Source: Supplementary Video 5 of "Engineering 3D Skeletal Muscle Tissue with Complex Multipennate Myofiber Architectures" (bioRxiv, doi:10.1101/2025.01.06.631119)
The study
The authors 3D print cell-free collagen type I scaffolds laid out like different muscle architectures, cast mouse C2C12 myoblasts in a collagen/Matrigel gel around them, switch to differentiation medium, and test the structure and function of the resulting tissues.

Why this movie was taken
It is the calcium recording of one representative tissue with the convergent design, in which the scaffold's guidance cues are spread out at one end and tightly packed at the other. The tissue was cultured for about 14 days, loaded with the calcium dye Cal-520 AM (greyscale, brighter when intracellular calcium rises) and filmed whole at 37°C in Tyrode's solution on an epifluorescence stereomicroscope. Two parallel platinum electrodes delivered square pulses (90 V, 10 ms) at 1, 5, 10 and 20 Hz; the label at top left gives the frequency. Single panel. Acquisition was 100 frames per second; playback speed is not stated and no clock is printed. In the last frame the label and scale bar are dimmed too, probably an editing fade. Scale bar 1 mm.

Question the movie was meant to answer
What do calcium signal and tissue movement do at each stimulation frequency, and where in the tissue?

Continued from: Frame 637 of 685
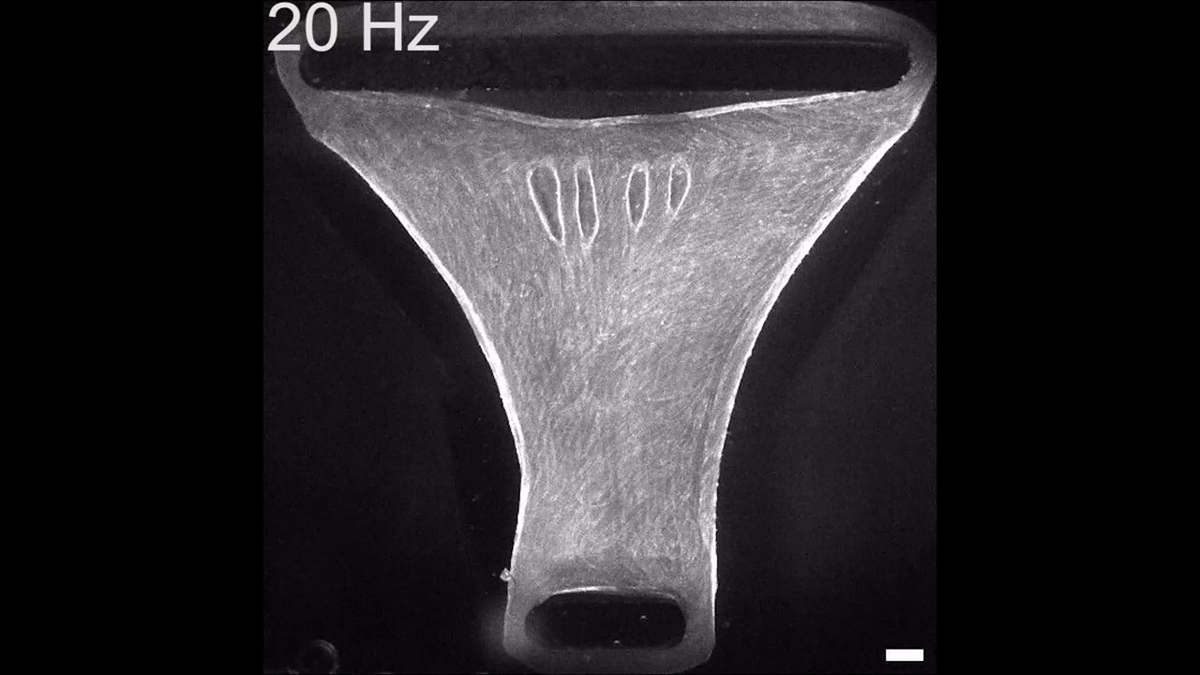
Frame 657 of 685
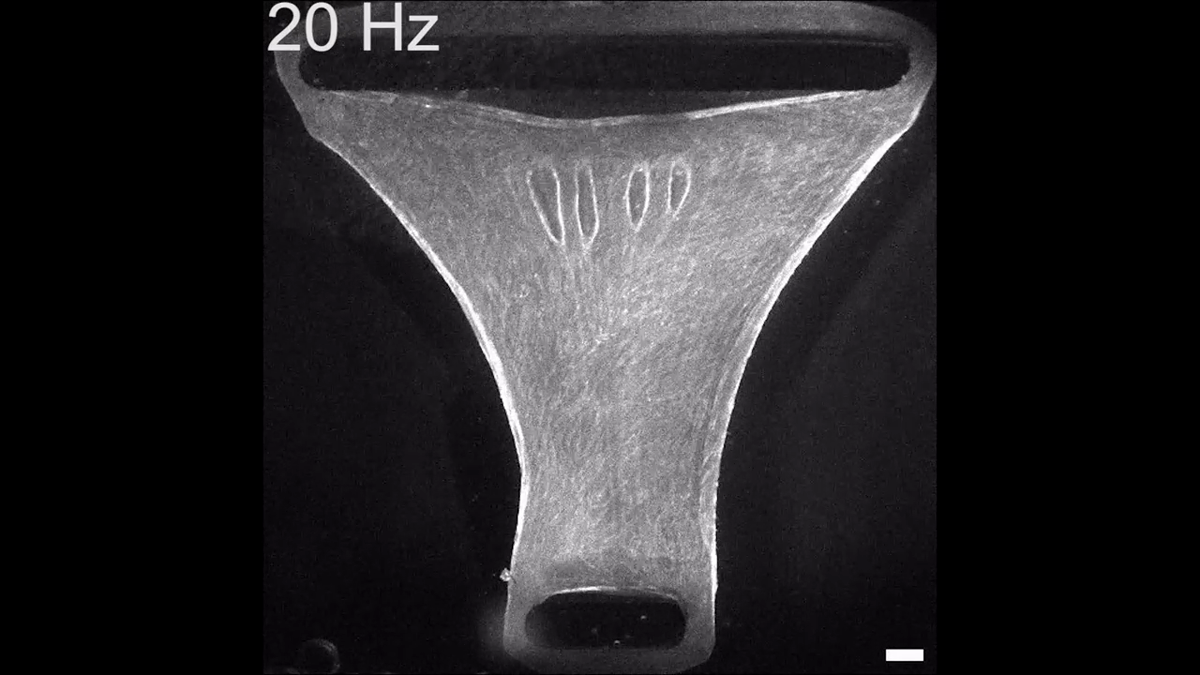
The myotubes keep calcium elevated at 20 Hz, and the slow sag is nearly level by now. Over these 20 frames (about 0.7 s if the timing holds), Cal-520 away from the shaded corner slips by only a few percent of its rise. After single 1 Hz pulses, the tissue lost most of its rise within about ten frames, so continued pulses fit much better than early relaxation, although clearance can be slower after a long calcium load. Release and SERCA uptake may be settling at a lower balance, with sodium channels recovering incompletely, RyR1 partly inactivated or stores run down.

The loss shows no clear regional pattern in the myotubes themselves: the oblique group beside the midline, the opposite flank and the narrow half all keep a similar share of their rise. The corner of the wide end still looks smoother and dimmer, but its shadow now advances along that flank with an arc-shaped front that crosses tissue while the neighbouring bath brightens. A drifting veil, perhaps bubbles from the electrode, explains that better than a local failure of release.

The inner edge, gap tips and oblique border hold their positions, so the slight contraction probably persists at this lower calcium.

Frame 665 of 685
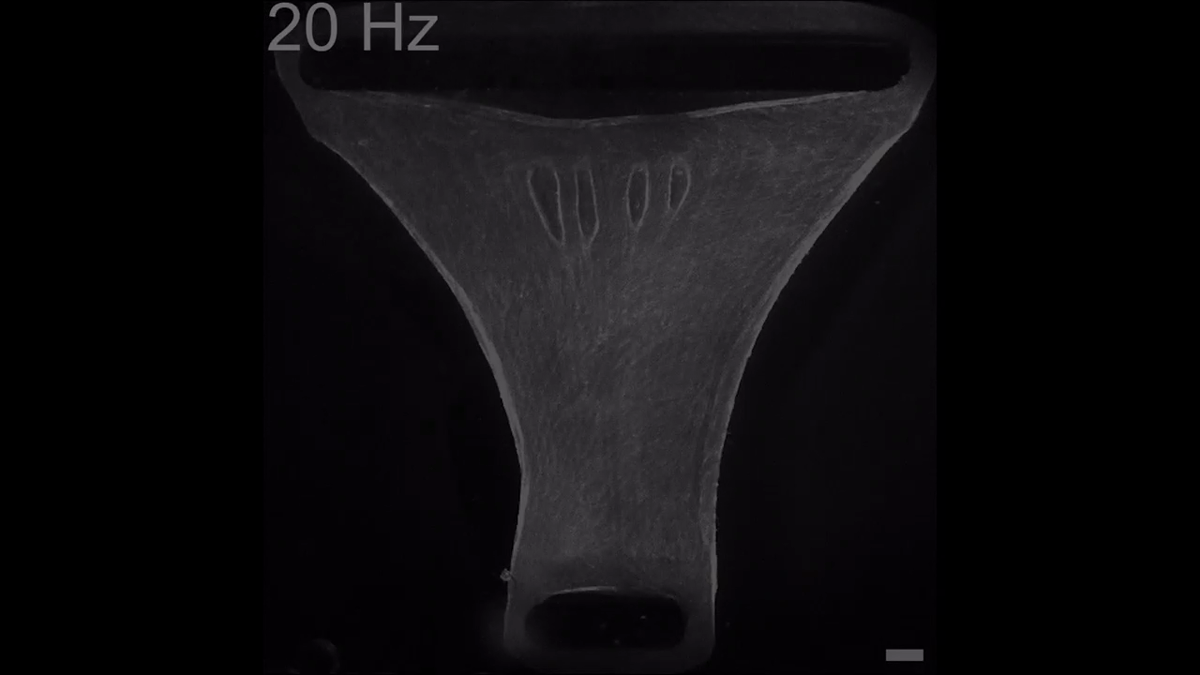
The myotubes probably still hold partly raised calcium as the recording ends, with no sign that they relax in these last frames. The label and scale bar dim in step with the tissue, so the overall darkening is an editing fade and not SERCA clearing Cal-520 signal. Beneath it, the oblique streaks beside the midline and below the gaps remain distinguishable, unlike the smooth interior seen after single 1 Hz pulses. Further slow sag could be hidden, and recovery after 20 Hz is not captured.

The wide end's inner edge and gap tips stay in place, so the slight contraction is not visibly released.

Across the movie, calcium falls most of the way to rest between pulses at 1 Hz, clears only partly between the separate transients at 5 Hz, fuses with a small ripple at 10 Hz, and fuses smoothly but sags across the tissue at 20 Hz. Release involves the whole tissue, while movement is only tens of micrometres, at both ends and along the oblique flank, consistent with largely isometric force and imperfect alignment.

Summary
This engineered muscle turns field pulses into calcium release. Depolarised myotubes very probably open RyR1 through Cav1.1, and SERCA then returns calcium to its stores. At 1 Hz, Cal-520 rose throughout the tissue within one or two frames at about frames 95, 125, 155, 185 and 215, with no visible front, so the field probably excites the myotubes directly. If 30 frames equal 1 s, each transient reached its low point in about 0.45 s, still above the pre-train level, and a weaker second rise followed every pulse. At 5 Hz (from about frame 263 until the fade), separate transients came about every six frames on a raised floor, with peaks growing only slightly. At 10 Hz (from about frame 411), calcium summed within a few pulses to a rippled plateau that lost roughly a fifth to a quarter of its rise. At 20 Hz (from about frame 563), it fused without clear ripple, peaked near 569, then sagged by about a third. Movement was tens of micrometres, suggesting mostly isometric force, which was not measured.

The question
For calcium, the movie answers well. Pulses stay separate at 1 Hz (95–215), overlap partly at 5 Hz (263–375), nearly fuse at 10 Hz (411–521) and fuse at 20 Hz (563–657). Responses involve the whole tissue. Bright free edges and gap rims may reflect cell density and near-saturation, not greater release. Levels cannot be compared across clips, because background and resting brightness differ between them.

For movement, the answer is partial. The gaps and wide inner edge shift about 10–25 µm toward the narrow end, the narrow anchor's edge shifts up to about 30 µm the other way, and the oblique flank's border moves outward by up to about 40 µm. At 1 Hz this is a barely detectable twitch; at 5 Hz and above it is held. It builds after calcium is already high at 10 and 20 Hz (411–441, 565–607), which favours real contraction. Edge brightening inflates the border values.

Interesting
First, border cells, the oblique flank and, more weakly, the interior brightened again 0.5–0.7 s after each of the four 1 Hz pulses that were followed by a full interval (frames 109–213). The overall signals of the parallel and multipennate tissues in the same study show no such rise. Its timing is fairly certain, its cause is not: rebound excitability, coupling and stretch on relaxation are candidates. Vary the pulse interval, then block gap junctions or contraction.

Second, calcium sagged across the tissue during 10 and 20 Hz trains, and similarly in those two other tissues. Reduced release or bleaching could explain it; image without pulses at the same exposure, then test recovery with single pulses. The stronger darkening of one wide-end corner (from about 485 and 625) is probably haze over the tissue, since rim, slot and bath change too. Bubble-like objects appear in the bath, and pulsed platinum electrodes can electrolyse medium [PMC10668359].

Third, myotubes run along free borders and curl or slant in the narrow half (215), so border tension may compete with scaffold cues. The misalignment is fairly certain, the cause a guess. Compare actinin-stained tissues with altered borders or no scaffold.

